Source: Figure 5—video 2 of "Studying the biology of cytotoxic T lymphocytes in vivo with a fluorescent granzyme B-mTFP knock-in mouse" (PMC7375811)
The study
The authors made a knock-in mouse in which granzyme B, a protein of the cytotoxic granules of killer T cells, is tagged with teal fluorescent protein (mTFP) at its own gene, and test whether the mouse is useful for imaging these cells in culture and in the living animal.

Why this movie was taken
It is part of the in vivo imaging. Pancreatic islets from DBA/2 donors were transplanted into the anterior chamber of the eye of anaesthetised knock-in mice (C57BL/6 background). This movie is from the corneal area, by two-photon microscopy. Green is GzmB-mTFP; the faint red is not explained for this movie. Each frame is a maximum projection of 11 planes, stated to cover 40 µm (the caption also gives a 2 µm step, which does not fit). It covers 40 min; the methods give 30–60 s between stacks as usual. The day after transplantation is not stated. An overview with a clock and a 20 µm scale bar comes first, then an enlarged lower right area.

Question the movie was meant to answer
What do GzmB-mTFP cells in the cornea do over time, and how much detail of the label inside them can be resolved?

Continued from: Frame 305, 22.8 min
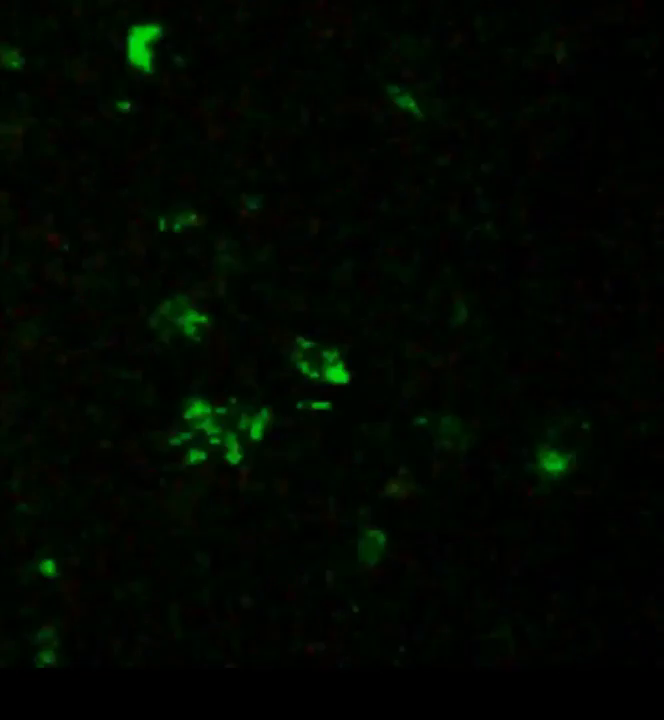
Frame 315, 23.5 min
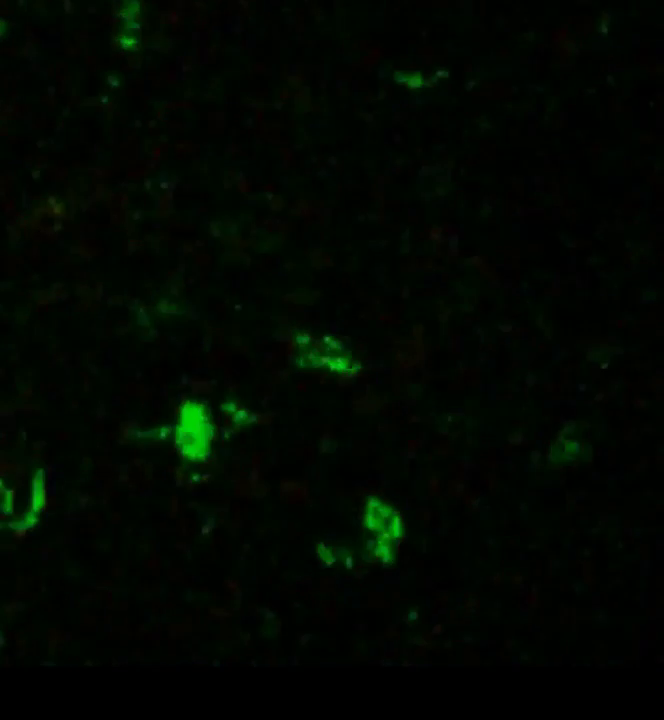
The brightest granzyme B-positive cell regathers its granules without leaving its place. Its scattered clumps consolidate into a dense mass, become a cap above weaker puncta, then form an oblong body. It stays dense both when the autofluorescent patch is absent and the most distant neighbour bright, and when that pattern reverses, so this compaction is probably real and depth alone explains it poorly. The loosening I raised was therefore transient at most. A thin, punctate extension now persists for two steps on the side away from the punctate neighbour, perhaps granules in a narrow protrusion as the cell prepares to move, though it could belong to another cell.

The farther neighbour nearly vanishes, recovers its dense end, then shows puncta strung along one side, so the sustained polarity I described is less secure. The lowest cell brightens and resolves into lobes around dark gaps, with separate clumps beside it; these could be a dim cell or fragments, and release is not shown. The hooked body appearing abruptly at the edge probably entered the imaged volume.

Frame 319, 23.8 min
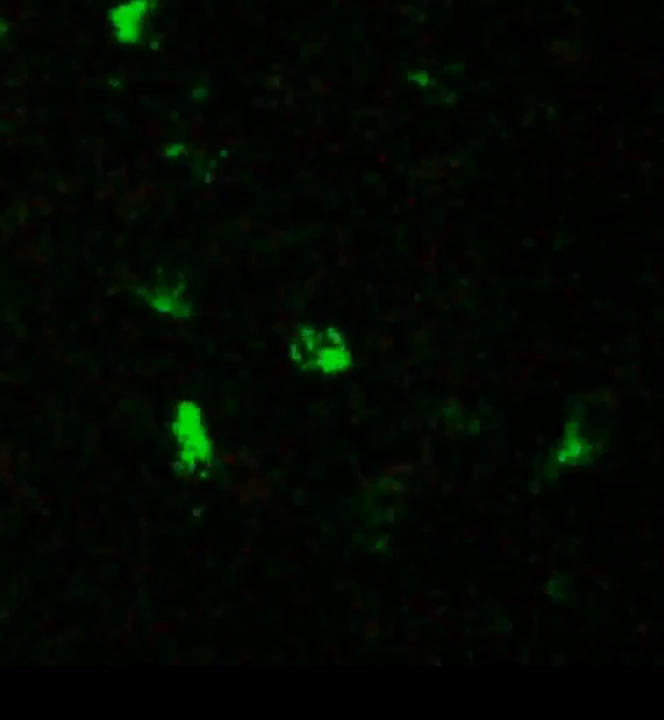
The brightest granzyme B-positive cell keeps its dense granule store in place but becomes more asymmetric. In one step, its oblong mass narrows and lengthens, and the end toward the lowest cell breaks into puncta. The punctate extension disappears along with the punctate neighbour and the hooked edge body, so it may have belonged to another cell, and my suggestion that it was a protrusion preparing for movement gains no support. No advance is visible.

The farther neighbour regains a rounded, dense cluster on the side away from the bright cell, with puncta ringing dark gaps, one probably the nucleus. Its return to the earlier arrangement makes persistent polarity likelier, with the weaker strung-out form perhaps a different slice.

The lowest cell fades to faint spots while the most distant neighbour brightens, repeating the earlier depth-linked pattern rather than showing degranulation. The nearest neighbour, above the bright cell, brightens into a fan with fine projections; these could be granules in narrow protrusions, and the cell has stayed close to this place since about 22 min on the overview's clock.

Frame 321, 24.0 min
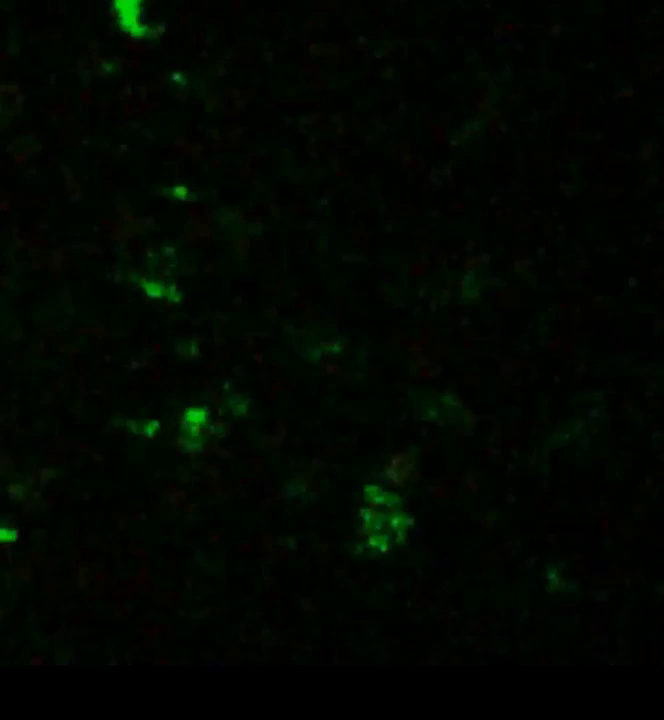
Most of the grouped granzyme B-positive cells change label together in one step, so cell behaviour is hard to separate from sampled depth. The brightest cell drops from a long, dense mass to a small cap above a dim, hollow body, and the farther neighbour fades to a faint strand. At the same step the lowest cell recovers its lobed clumps around dark gaps and the most distant neighbour nearly disappears. A tapering body stands beside the cap where the punctate extension lay; as it is now separate from the shrunken bright label, it may be another cell rather than a protrusion. Such opposite changes without matching movement fit a new slice of tissue better than simultaneous degranulation. However, I earlier linked a strong cap to a strong lowest cell, and here they diverge, so the tissue may be tilting or the cells changing height independently.

The fan-shaped nearest neighbour keeps its dense base and moves only about as far as nearby spots. Its projections now look like separate puncta above a dark gap, so they are perhaps granules around a nucleus rather than in the protrusions I suggested. No cell clearly advances.

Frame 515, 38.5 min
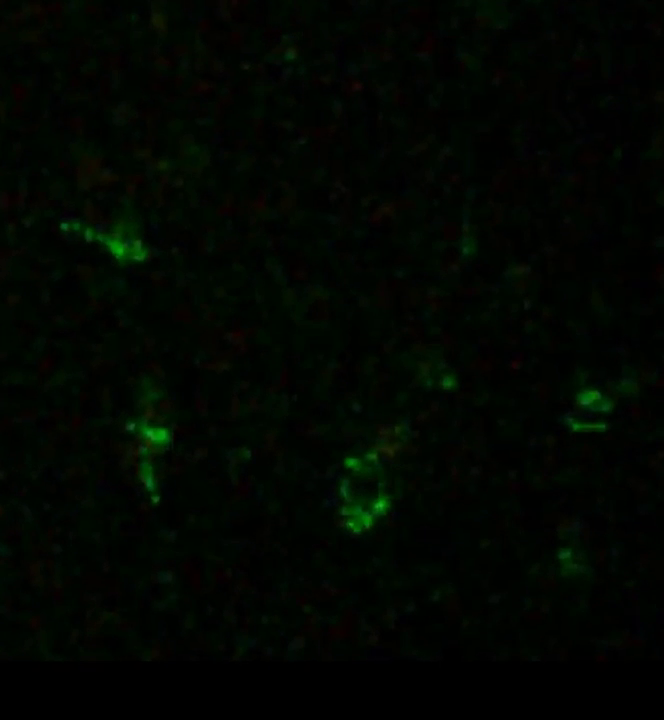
The lowest granzyme B-positive cell shows its store most clearly here: within one stack, about 46 s by the overview's clock, the several lobes of the previous view are replaced by a broken ring of puncta, about 15 µm long, around one large dark area, probably the nucleus. The densest cluster lies at the end away from the two-channel spot beside it. The cell keeps its place in the tissue, so this looks like the same cell. Its granules are biased toward one end but still spread around the periphery, which fits a loaded cell that is not focusing them on a target. Fusing lytic granules in human CTLs are only about 0.3 µm across (PMC4546685), so the smallest puncta may be single granules but cannot be sized here; larger ones are probably clusters.

The brightest cell has faded to a small cluster with a thin strand leading away from the group, probably because most of it left the sampled depth. The fan-shaped nearest neighbour now has a row of separate puncta leading from its dense base, which revives the idea of granules in a narrow protrusion.

The playback freezes on this stack, from about 35 min on the overview's clock, while arrows pick out puncta of the ring, so the unchanged pattern does not demonstrate stable granules over the labelled minutes. Killing remains untested.

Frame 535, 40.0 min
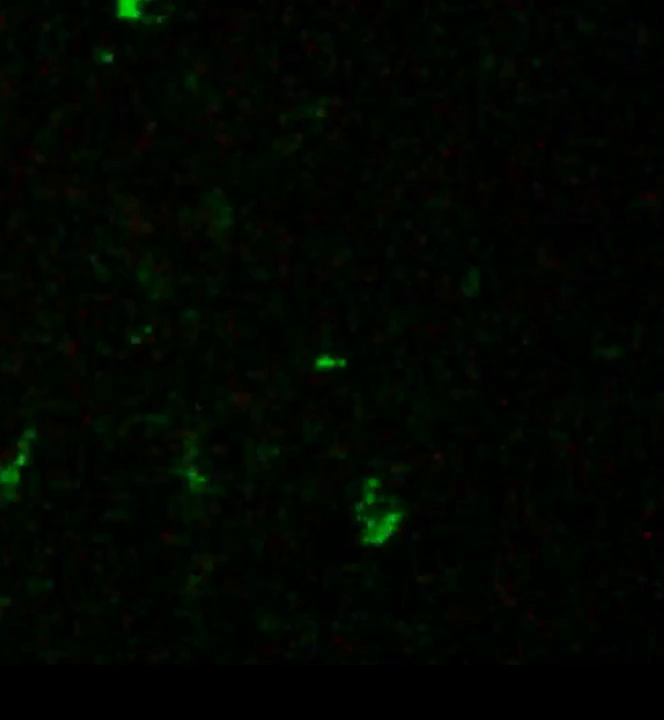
The lowest granzyme B-positive cell now holds its store more unevenly. When the frozen view gives way, at the next stack about 46 s later, its open ring of puncta is replaced by a dense mass at the end away from the two-channel spot, with a few puncta running up one side of a smaller dark gap, probably the nucleus. The dense end is the one that already held most label, so granules may be gathering behind or beside the nucleus, as in a T cell polarising to crawl. A different slice through the same ring could look similar, and no target or release is seen.

Depth clearly contributes: the two-channel spot fades, and the nearest neighbour with its punctate row and the distant pair vanish without visible departure. The brightest cell is down to a dim smear near its last position. A compact strip lies where the farther neighbour was, so it is probably a shallow slice of that cell, and a bright edge body appears without visible approach. The possible protrusion therefore remains untested. The lowest cell moves hardly at all, so crawling is not shown.

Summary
Granzyme B-mTFP reports which cells made this cytotoxic protein and where they store it. In such responses, primed CD8 T cells enter foreign tissue and release granules when they recognise a target; most labelled corneal cells are probably these CTLs. By the overview clock, the brightest cell pauses for about 5 min, then crawls until about 17 min, at about 5 µm/min at first and then about 3. Its net shift by 16.5 min is 50–65 µm. Two neighbours also draw together ahead of it. From about 22 to 31 min it lies almost touching another cell, moving about 1 µm/min, mostly drift. From 36 to 41 min what is probably the same cell crawls out of the group at 3–4 µm/min, label-poor end first.

The enlarged part replays the same stacks, so its events are not later ones. It shows the early migration (15.6–18.9 min labels), then the halted cell, whose label alternates between caps and lacework (19.6–23.8 min). The lowest cell has puncta around its probable nucleus at 38.5 min and a dense mass at 40.0 min, only one stack later. The replay then repeats the final departure. Changing depth explains many gains and losses; no degranulation or killing is shown.

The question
The movie answers partly. It clearly shows granzyme B-positive cells in the cornea combining pauses with crawling; the likeliest history of the brightest cell is pause, advance, a halt of some 17 min beside other cells, and departure. The moving speeds resemble the median of about 5 µm/min for CTLs on islets in culture, and in the same allograft model infiltration started from the cornea (PMC7369940). Intracellular detail is good enough to resolve puncta around dark gaps, dense caps and elongated arrays, best at 0.0, 21.0, 23.5 and 38.5 min. The smallest puncta may be single granules, but larger ones are probably clusters, and optical blur prevents a firm count. Individual granules could not be followed reliably, because projection, drift and changing depth alter the label between stacks. Target recognition and release remain unanswered.

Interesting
1. Granules may regroup before crawling and then trail. In both of the brightest cell's departures the label-poor end led and the dense mass followed. Confidence is moderate for trailing, low for regrouping as a trigger, since a cap with a sparse end was present from about 22 min, long before the second departure, and that cell's identity was nearly lost for about 2 min. Membrane, nuclear and centrosome labels with faster imaging would test this.

2. Two loaded cells rested together without sustained granule focusing between them, and at least one probably left later. They may share adhesion or an unlabelled antigen-bearing cell. Confidence is moderate for pairing, low for its cause. Labelled donor and antigen-presenting cells, a calcium reporter in the T cells, and syngeneic islet grafts would help separate these.

3. Rows and small groups of puncta appeared beside cells at 21.0, 23.5 and 38.5 min. They could be granules in narrow protrusions, dim neighbours, fragments or released material; the row at 23.5 min returned separate from the bright label at 24.0 min, which favours a neighbour there. Confidence is low. A membrane label would show whether they lie inside cells, and unprojected stacks with fragment or autofluorescence controls would narrow the rest.

